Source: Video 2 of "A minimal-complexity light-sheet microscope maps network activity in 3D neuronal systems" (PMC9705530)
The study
The authors build a simple light-sheet module that replaces the condenser of a standard inverted microscope. The light-sheet stays still while a light piezo stage steps the sample through it along z. They intend it for volumetric calcium imaging of stem cell derived neuron cultures.

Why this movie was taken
It is a technical test of the acquisition, with no cells. Fluorescent beads (200 nm according to the movie legend) are embedded in 1% low melting point agarose and recorded with the settings used for calcium imaging: 20x objective, 5 volumes/s, 20 planes per volume. Single panel, maximum intensity projection, in false colour; no colour bar is given. The bead colour and laser line used for this movie are not stated. The printed clock (min:sec) runs from 00:00 to 29:54; the 300 frames are therefore about 6 s apart, so only part of the recorded volumes is shown. Scale bar 100 µm.

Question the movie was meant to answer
How do embedded beads behave, in position and in signal, during 30 min of continuous fast scanning by the stage?

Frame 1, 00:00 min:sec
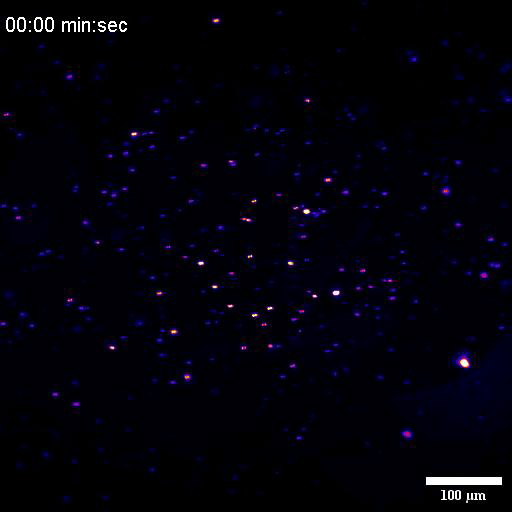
The system holds no living cells: it is a population of fluorescent 200 nm beads cast in 1% agarose, a polymer mesh filled with water that should trap most of them. A free bead this size would diffuse several micrometres in water over the 6 s between frames, so a bead that keeps its place is held by the gel. The piezo carries the gel through a stationary light-sheet, 100 planes per second, and each bead emits only while it crosses the sheet. About 9,000 passes in 30 min will test whether repeated acceleration shifts or deforms the gel, and whether the dye bleaches. For neurons, drift or fading could pass for a calcium change.

At the start, well over a hundred separate beads are scattered through the gel. The brightest cluster toward the middle of the field, probably where the sheet is thinnest or most intense, while peripheral beads are dimmer and some look blurred. Each spot reports the optical response, not the bead's size; many are stretched sideways or doubled, which could be aberration or motion during exposure. The large, saturated spot at lower right is probably a bead aggregate. The projection hides depth, and one frame cannot yet show stability.

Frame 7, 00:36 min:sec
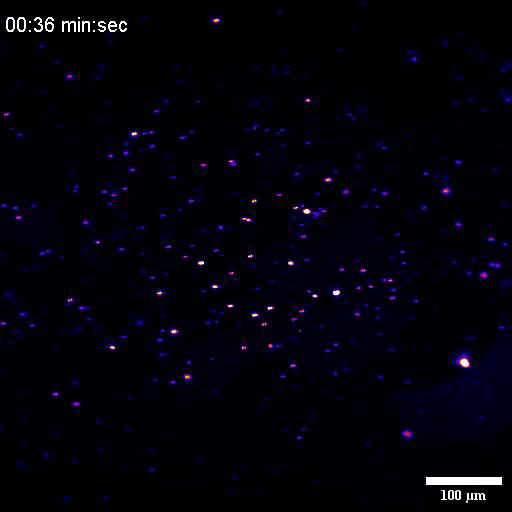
The beads' emission rises together while the agarose holds them in place through about 180 passes of the stage. Of 130 beads followed, more than four in five below saturation gain over 5% and almost none loses; the typical gain is about 15%. The faint haze at lower right brightens by about a fifth as well. Bleaching would do the opposite, and a small axial shift should dim some beads as it brightens others, so a shared cause is more likely: an excitation source warming up, or the sheet settling into alignment or focus. The brightest beads gain less, at least partly because they are saturated. In neurons, such a rise could pass for a slowly climbing calcium baseline.

The same constellation persists, whereas a free 200 nm bead in water would typically wander more than 10 µm in 36 s. All beads shift by about a quarter of a micrometre together, up and right, and neighbours keep their spacing, so the gel shows no lateral shear. Axial drift is less constrained, because the projection discards depth. The sideways and doubled shapes recur at the same beads, which argues against random vibration; fixed aberration, reproducible stage motion or truly adjacent beads remain possible.

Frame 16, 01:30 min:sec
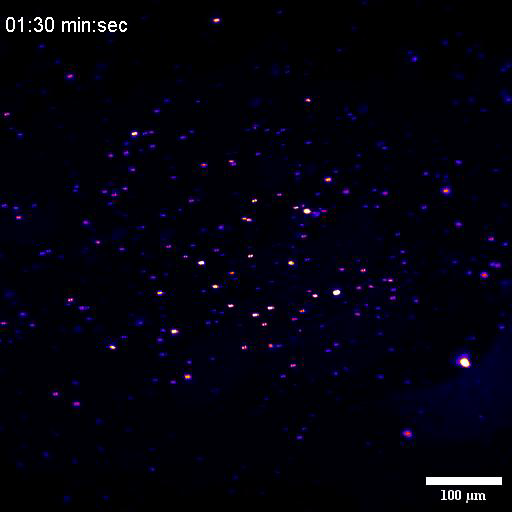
The beads go on brightening together through about 270 further passes of the stage, some 450 in total. The typical unsaturated bead gains another 13%, and hardly any loses, so it now emits about 30% more than at the start; the haze beside the presumed aggregate rises by a similar proportion. A gain shared by beads and haze again suggests excitation or alignment still settling, rather than chance differences in how the sheet samples each bead.

The gel also shifts slightly as a block, by about 0.3 µm up and 0.3 µm right, or about 0.6 µm from the start. Its speed, some 0.45 µm per minute, would suit warming or mechanical relaxation just after the run began, but that is a guess. Neighbouring beads keep their spacing, so the agarose itself shows no lateral creep.

In other work, 1% agarose had an average pore of about 120 nm, although some lipid vesicles still moved through it (PMC10938137). A rigid 200 nm bead should therefore be trapped in most places but could jiggle in a wide pore. None is seen to travel. Because the movie shows only one moment in about 30 volumes, brief movements that recover between frames could be missed.

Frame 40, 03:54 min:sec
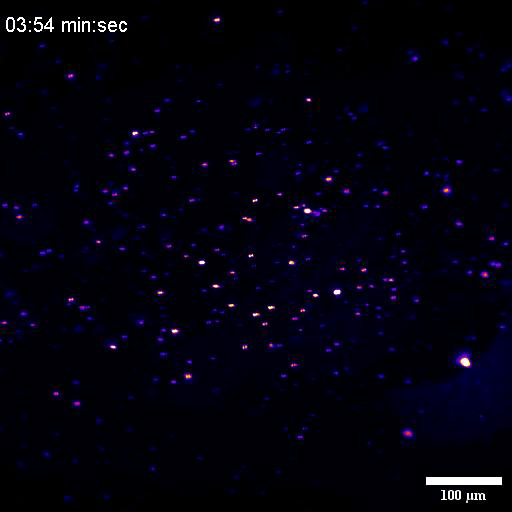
The bead-filled gel keeps drifting as a block through about 720 more stage passes, nearly 1,200 in total. Beads across the field move together by about 0.5 µm up and 0.7 µm right, which brings the displacement since the start to about 1.5 µm, while their spacing is unchanged. Independent escape of beads would scatter their directions, and shear or shrinkage would change the spacing, so slow thermal or mechanical drift of the sample relative to the optics is more likely. The speed, about 0.35 µm per minute on average, is lower than at first, as expected if the setup is settling. A shift this small would barely move a neuronal cell body of about 10 µm out of its measurement region.

The shared rise in bead emission levels off. The typical bead gains only about 5% more, most of it in the first minute, and reaches a plateau roughly a third above its starting level; individual beads now vary more, with some central ones dimming. A source or alignment reaching its steady state would produce such a plateau. The mixed changes that remain could come from slight axial drift, invisible in the projection, altering how the planes sample each bead.

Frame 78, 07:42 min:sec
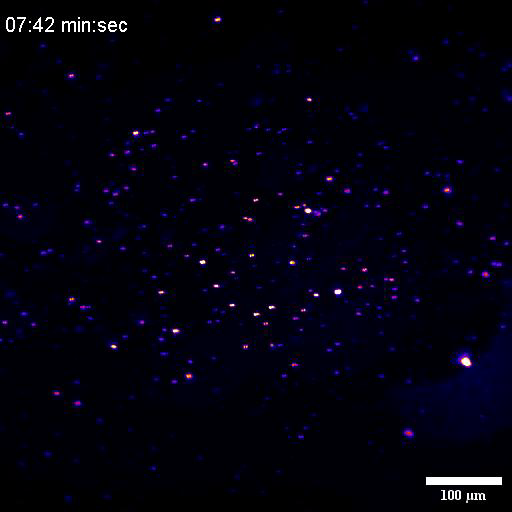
The bead-filled gel continues its drift as a block through about 1,140 more stage passes, some 2,300 in total. Beads near the left edge, in the centre and near the right edge all move about 1.1 µm the same way, now mostly right and only about 0.3 µm up, while their spacing stays the same within what can be read. The mesh therefore still holds the beads, and the agarose shows no measurable shrinkage or shear. The movement is gradual, not a jump, and at just under 0.3 µm per minute it is slower than in the first minutes, which probably reflects thermal or mechanical settling of the sample, holder or microscope, though the movie cannot tell these apart. A neuronal cell body would stay in its measurement region for many minutes, but fine neurites would be less tolerant.

Bead emission has passed its plateau and begins a slow decline. The typical unsaturated bead loses about 6%; over half lose more than 5%, while about one in seven gains. Slight bleaching could explain the net loss. The beads that gain need something more, and slow axial displacement, changing how the planes sample each bead, is the likelier cause there. The haze does not fade, so weaker excitation is not an obvious explanation.

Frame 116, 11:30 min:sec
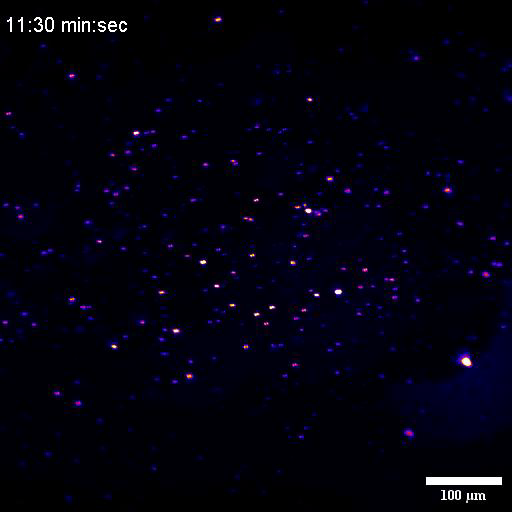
The bead-filled gel keeps drifting as a block through about 1,140 more stage passes, some 3,450 in total, but much more slowly. Beads at both sides, in the centre and the presumed aggregate all shift by only about half a micrometre to the right, with the earlier upward component no longer detectable. Their spacing holds, so the agarose still shows no measurable lateral deformation. The speed, about 0.13 µm per minute, is half that of the previous interval and less than a third of that in the first minutes. Such slowing suits a sample, holder or microscope relaxing toward equilibrium, with the upward movement finishing first, but that is a guess.

Bead emission continues its slow decline: the typical unsaturated bead loses 3 to 6%, and few gain. Slight bleaching is therefore possible, but it cannot explain everything: one bead below the centre fades clearly while its close neighbour holds under nearly the same illumination. Slow axial displacement, changing how the planes sample each bead, still fits such differences better. The haze holds its level, which gives no sign of falling excitation.

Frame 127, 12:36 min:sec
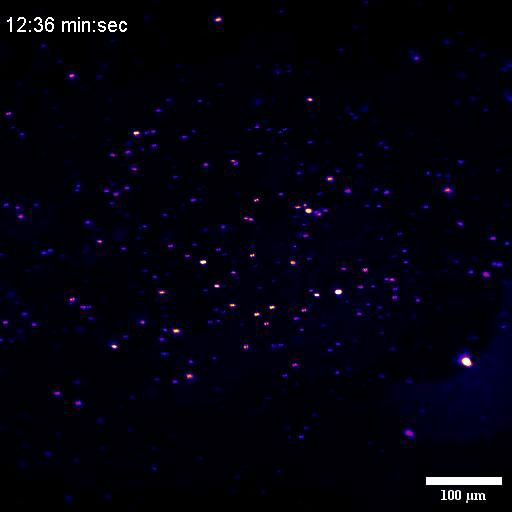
The agarose still holds the beads in fixed relative positions through about 330 more stage passes, some 3,780 in total. The shared displacement is about 0.2 µm to the right, in keeping with the slow drift.

Bead emission does something new. It is nearly steady until 12:30, then almost every bead dims by 5 to 10% within 6 s, including the brightest bead above the centre, one at upper left and one at lower left. The brightest bead right of centre and the presumed aggregate stay saturated, so they could hide a similar loss. Bleaching should accumulate gradually with each exposure, so a step within 6 s points instead to lower excitation or weaker detection. A small axial shift is less likely, because it should brighten some beads as others dim. The printed scale bar keeps its brightness, so the whole picture has not simply been darkened by video encoding. One dim frame cannot show whether the drop lasts. In neurons, a similar shared step could be mistaken for a synchronous fall in calcium.

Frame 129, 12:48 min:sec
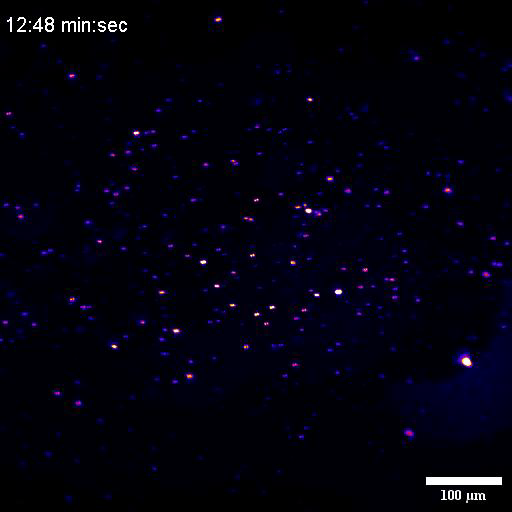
The beads' shared dimming proves transient. It deepens at 12:42 to nearly a quarter below the earlier level in beads across the field, then lifts by 12:48, when beads are back within about 2% of where they stood before. The whole dip therefore lasts 6 to 18 s. Bleached dye would not recover in bead after bead within 6 s, so bleaching is effectively ruled out as the cause. An axial shift also looks unlikely, because beads at different depths should gain or lose signal individually rather than dip together.

At the low point, even the saturated bead right of centre and the presumed aggregate weaken, by about the same fraction as unsaturated beads and to rather flat levels. Steadily weaker excitation should leave strongly saturated objects clipped. A frame that averages normal and darker volumes would lower both equally, as would rescaling after detection; the movie does not say which. The haze also falls by nearly a fifth while the printed scale bar does not, which argues against encoding of the whole picture.

The agarose keeps every bead in place through these 60 or so passes, with no visible jump. In a neuron culture, such a dip would be recognisable because it reaches all objects at once, including any that cannot signal.

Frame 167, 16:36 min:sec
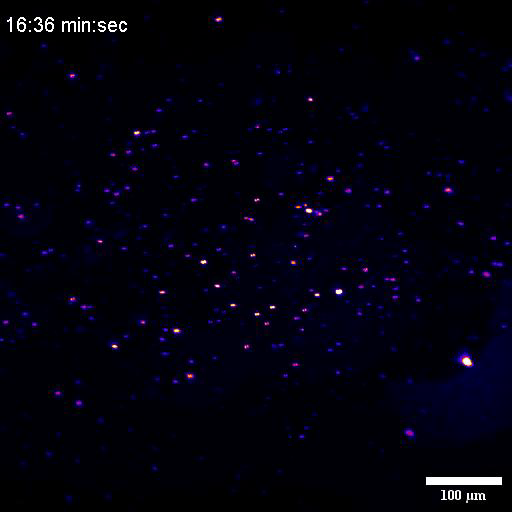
The bead-filled gel keeps drifting as a block through about 1,140 more stage passes, nearly 5,000 in total. Beads at both sides, in the centre and the presumed aggregate all move right by roughly 0.5 to 0.7 µm, with little vertical component. The speed, about 0.15 µm per minute, is well below that of the first minutes but has stopped falling, so the drift has slowed without ending. Bead spacing is unchanged, so the mesh shows no measurable lateral deformation. The displacement since the start is now about 3.7 µm: tolerable for a neuronal cell body, but enough to carry a thin neurite out of a fixed measurement region.

Bead emission shows no lasting trace of the brief shared dip. The slow decline goes on, with a typical loss of 4 to 7% among unsaturated beads; about half lose more than 5%, including the isolated bead above the centre and one at left, while several bright central beads hold and about one in seven gains. Slow bleaching could contribute, but the unevenness still suggests altered axial sampling as well.

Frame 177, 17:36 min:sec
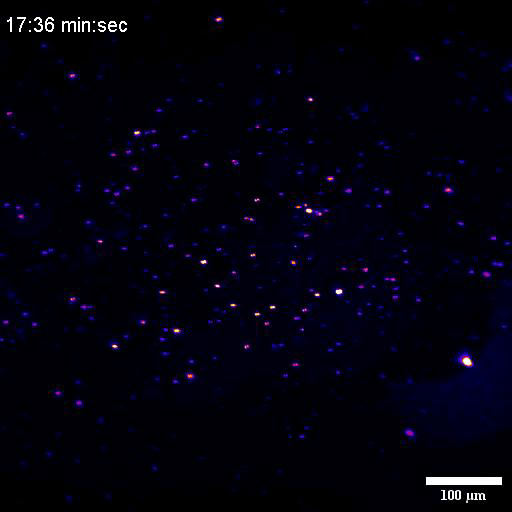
The bead-filled gel changes very little over about 300 further stage passes, some 5,280 in total. Beads in the centre, at both sides and in the presumed aggregate shift together by only about 0.1 µm, and neighbours keep their spacing. That is compatible with the slow drift of about 0.15 µm per minute, though too small to establish it alone, and it rules out any sudden slip of the gel or holder.

Bead emission is also close to steady. The typical bead loses only 1 to 2%, in line with the slow decline so far, and there is no shared dip like that near 12:42. Any bleaching is therefore too slow to stand out over a minute, and the saturated beads could hide a small loss. On this timescale, a neuron's calcium baseline would probably not be visibly distorted by either drift or fading.

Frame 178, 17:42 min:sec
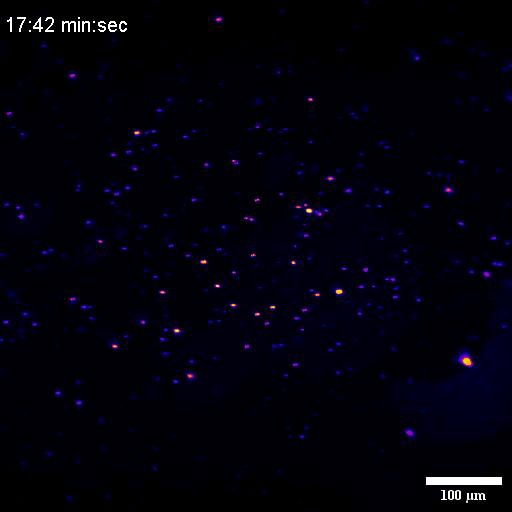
The beads dim together for a second time, while the gel stays put. Within 6 s and about 30 stage passes, beads at upper left, in the centre, at both sides and near the bottom all weaken, typically by a quarter, with no visible displacement or change in spacing. Gradual bleaching cannot drop the whole population this fast after a nearly steady minute, and an axial slip should make some beads brighter as others dim.

The saturated beads are informative. The bead right of centre, the brightest one above it and the presumed aggregate fall from saturation to rather flat levels, by about the same fraction as unsaturated beads. Steadily weaker excitation should instead leave the strongest object clipped. Either the signal is rescaled after detection, or the frame averages normal volumes with much darker ones. The printed scale bar does not dim, so encoding of the whole picture is an unlikely cause. The onset comes 5 min 6 s after that of the first dip, which hints at a regular artefact, but two events cannot establish a period. Whether emission recovers is not yet shown.

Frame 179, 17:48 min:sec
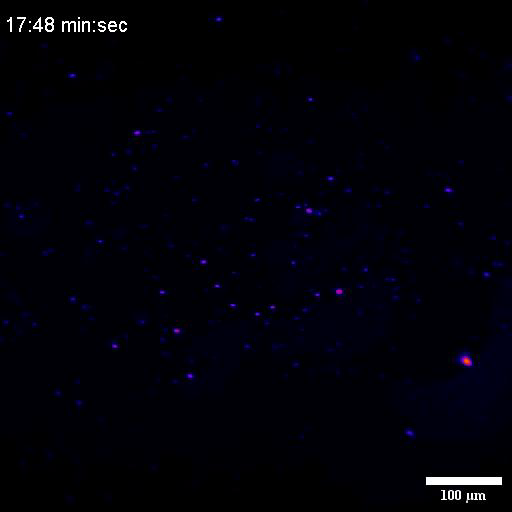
The beads lose far more signal within another 6 s, while the agarose holds every traceable bead in place and in its spacing. The dimming reaches the whole field at once: unsaturated beads keep only a fifth or less of their signal, most faint beads are barely detectable, and even the bright central ones are weak. Bleaching over about 30 passes cannot plausibly explain so steep a fall after hours-scale steadiness of only a percent or two per minute. Beads leaving the gel or slipping axially would not fade together without some brightening.

The formerly saturated beads now separate. The presumed aggregate stays brightest, at about half of the display range, while the bead right of centre and the one above it fall much further. Simple rescaling of clipped values would keep them equal, so that explanation is weakened. Reduced excitation fits: it brings back the differences that saturation had hidden, with the aggregate still the strongest source. The bright beads remain compact, which does not suggest a sheet far out of focus, and the printed scale bar keeps its brightness, which does not suggest encoding. The haze falls only by about half, so part of it may not depend on the same light. Whether the signal returns is still unknown.

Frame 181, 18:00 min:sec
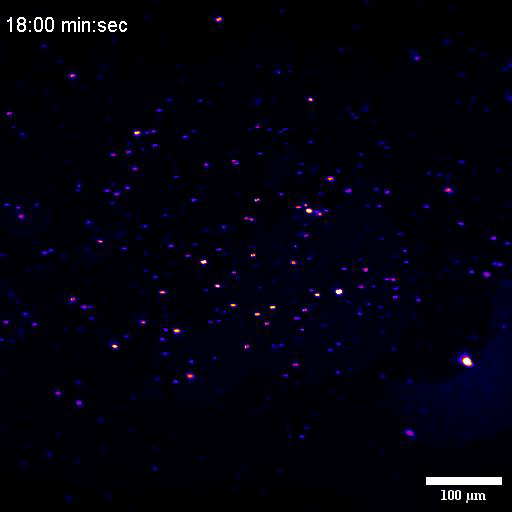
The beads' second shared dimming also proves reversible, so the dye has not been lost. Unsaturated beads stay at a fifth or less of their signal through 17:54, a floor nearly equal to that at 17:48. Within the next 6 s they return across the whole field to about 95% of their earlier level: faint beads reappear, and the brightest central beads and the aggregate saturate again. The dip therefore lasts roughly 12 to 24 s, and bleaching cannot explain it.

The agarose keeps every traceable bead in place through these 60 or so passes, so no lasting lateral slip accompanies the dip. The bright beads also stay compact while dim. A sheet out of the focal plane should blur or unevenly weaken them, so that explanation now looks weaker than a temporary fall in excitation or detection. The haze beside the aggregate recovers in step with the beads from about half its level, so it shares their cause; the smaller fall suggests that part of it is stray light or camera background. In neurons, such a rebound could mimic synchronous calcium activity.

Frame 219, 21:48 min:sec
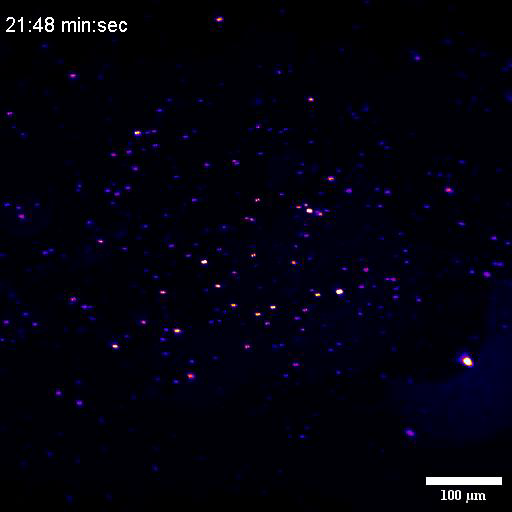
The bead-filled gel continues its slow drift as a block over about 1,140 more stage passes, some 6,540 in total. Beads at both sides, in the centre and in the presumed aggregate all move right by about 0.5 µm, still about 0.15 µm per minute, so the second dip left the drift unaltered. The displacement since the start is now about 4.5 µm, yet neighbours keep their spacing, and the agarose shows no measurable lateral deformation.

Bead emission stays recovered from the dip, but the slow decline steepens. The typical unsaturated bead loses 6 to 11%, most beads lose more than 5%, and only about one in 16 gains. The rate, near 3% per minute, is about twice that before the second dip. Simple bleaching of a fixed stock of dye should slow with time rather than quicken, so a growing mismatch between sheet, focus and beads may be adding to it. The haze, which fell and recovered with the beads in both dips, hardly fades, so lost excitation is not an obvious cause. Another dip near 22:50 would support a five-minute rhythm.

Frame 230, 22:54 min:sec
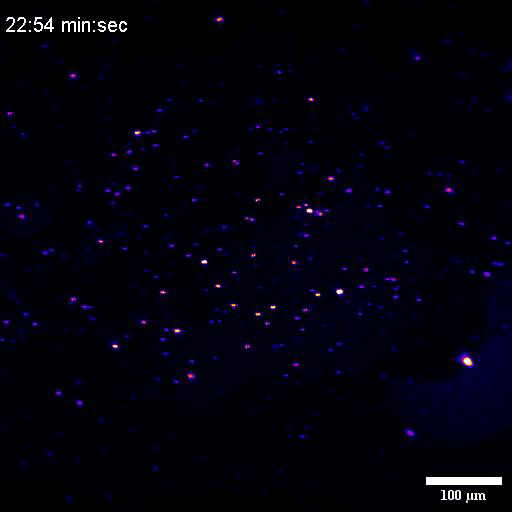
The bead-filled gel changes little over about 330 more stage passes, some 6,870 in total. The agarose keeps beads in the centre, at both sides and in the presumed aggregate in place and in their spacing; all shift together by little more than 0.1 µm, as the slow drift would predict.

Bead emission falls by another 3 to 5% in the typical unsaturated bead, which continues the steeper decline, while faint peripheral beads persist and the brightest beads remain saturated. No third shared dip has begun by 22:54. The first two dips began about 5 min 6 s apart, which would place the next onset near 22:48, so a strict period is not supported, although a slightly later onset remains possible. Five minutes of continued scanning without a dip also shows that the stage movement does not by itself make the beads fade together; an intermittent fault in illumination, detection or scanning could still do so.

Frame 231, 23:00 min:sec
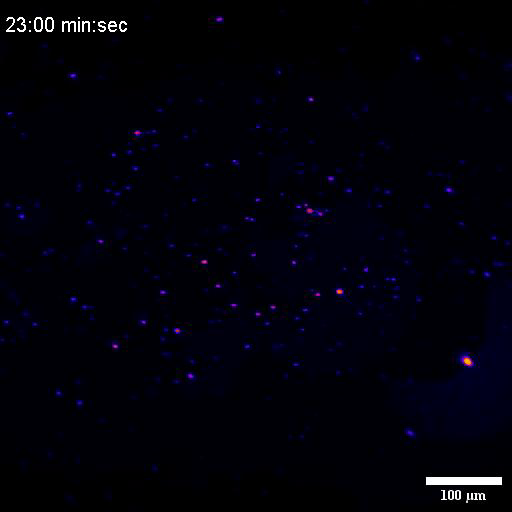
The beads dim together for a third time while the agarose holds them still. Within 6 s and about 30 stage passes, unsaturated beads throughout the field lose more than half of their signal, and many faint peripheral ones nearly vanish. Traceable beads keep their positions and spacing and stay compact, so bleaching, a slip of the gel or defocus remain poor explanations.

Onset follows the second dip by about 5 min 18 s, and that one followed the first by 5 min 6 s. A loose five-minute recurrence is now likely, though not a strict period. A slow cycle in laser output, room temperature or the acquisition routine could cause it.

The formerly saturated beads again separate: the aggregate stays brightest, the bead right of centre is lower, and the one above it lower still, the same order as at the bottom of the second dip. Lower excitation or detection would give this order. The aggregate's rather flat top could mean that the frame averages some normal volumes with darker ones. The haze falls too, while the printed scale bar does not, so video encoding is an unlikely cause. Recovery is not yet shown.

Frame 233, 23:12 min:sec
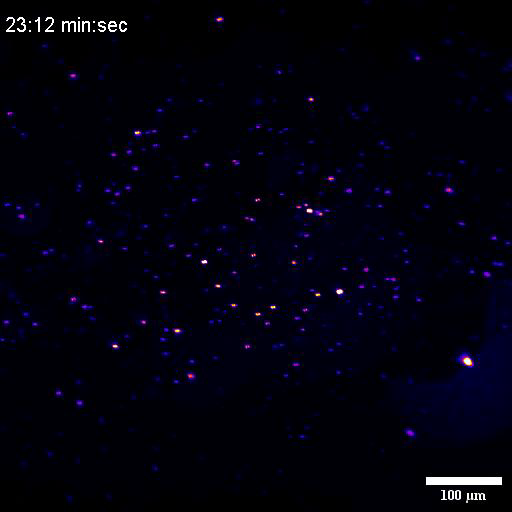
The beads' third shared dip also reverses, so their dye was again not lost. Emission stays low at 23:06, about half of the earlier level, with a slight rise in beads across the field. It then returns to within about 1% of its earlier level within 6 s, as faint peripheral beads reappear and the brightest beads saturate again. The low phase therefore lasts roughly 6 to 18 s, and its rapid return resembles the second dip, although it does not go as deep.

The agarose holds every traceable bead in place and in its spacing through these 60 or so passes, so no lateral slip accompanies the recovery. While dim, the formerly saturated objects keep the same ranking, with the aggregate brightest and the bead above centre weakest; the haze falls and recovers with them. This makes a temporary fall in excitation or detection the most plausible cause, though the movie does not report laser power. For neurons, a non-signalling reference bead would expose such a dip.

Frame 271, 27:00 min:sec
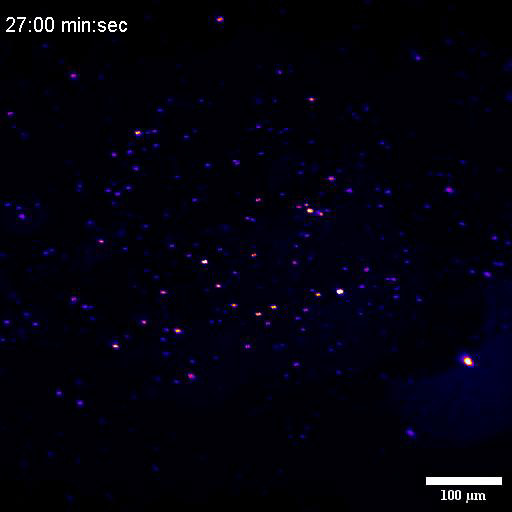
The beads' slow fading becomes nearly universal, while the gel keeps drifting as a block over about 1,140 more stage passes, some 8,100 in total. Of 130 beads followed, about nine in ten lose more than 5% and almost none gains; the typical unsaturated bead loses 14 to 21%, near 5 or 6% per minute, faster than in any earlier interval outside the dips. One bead just right of centre fades progressively, and others above it, toward the right edge and at lower left also weaken. Bleaching probably contributes. Yet first-order bleaching under steady light should slow with time, and the haze, which follows the beads in every dip so far, stays level. A growing mismatch of sheet, focus and beads is therefore a likely addition; the projection cannot separate the two. In neurons, this would pull calcium baselines down unevenly.

Beads at both sides, in the centre and the presumed aggregate all move right by about 0.5 to 0.7 µm, still about 0.14 µm per minute, so the third dip left the drift unchanged. The displacement is now about 5 µm, roughly half a neuronal cell body, yet bead spacing holds and the agarose shows no measurable lateral deformation. No shared dip is seen, as a loose five-minute recurrence would predict before about 28:06.

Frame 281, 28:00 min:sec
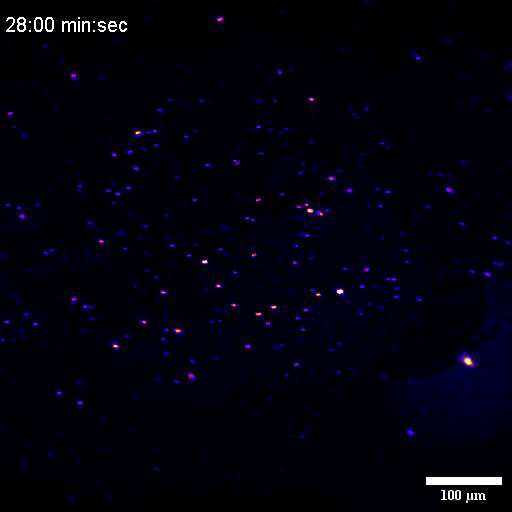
The bead-filled gel changes little in position over about 300 further stage passes, some 8,400 in total. The agarose keeps the central beads, those at both sides and the presumed aggregate in place, and neighbours keep their spacing. The shared shift is only about 0.1 µm, compatible with the slow drift, and there is no sudden slip.

Bead emission keeps fading: the typical bead loses about 5% in this one minute, and nearly half of them lose more. One bead below the centre and the doubled bead above it are among those that dim. The loss is now fast enough to matter within a minute, about three times as fast as around 15 min, whatever mixture of bleaching and changed sampling causes it. No shared dip has begun by 28:00. That is compatible with the loose five-minute recurrence, because the earlier intervals of 5 min 6 s and 5 min 18 s place the next onset at roughly 28:06 to 28:18. It is not yet evidence for a rhythm; the next few frames will test it.

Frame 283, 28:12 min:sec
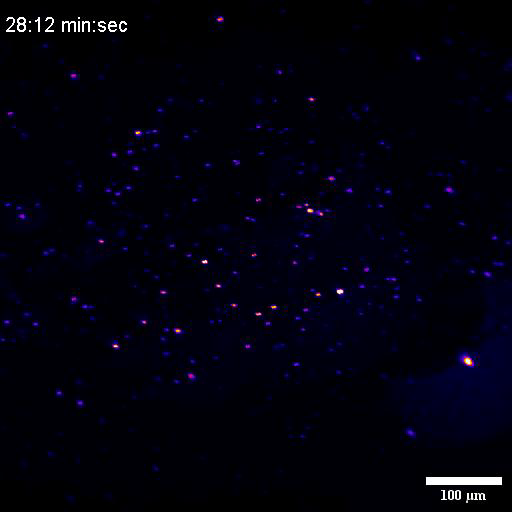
The beads dim together for a fourth time, but this dip is shallow and brief. At 28:06 unsaturated beads across the field weaken by about a seventh, as do usually saturated ones right of centre and above it, and by 28:12 they are back within about 2% of their earlier level. It therefore lasts less than 12 s. Dye lost to bleaching would not return this way. The agarose keeps every traceable bead in place and in its spacing through these 60 or so passes, so no slip accompanies the dip.

The onset falls 5 min 6 s after the third, within the predicted window. Four onsets 5 min 6 s to 5 min 18 s apart make the loose rhythm more convincing, though its depth and duration vary, and a deeper minimum could lie between frames. The aggregate, the strongest source, keeps its nearly saturated core while the bead right of centre does not. Simple rescaling of clipped signal would lower both equally, so a small, recurring fall in excitation or detection fits better. The printed scale bar is again unaffected, which speaks against video encoding.

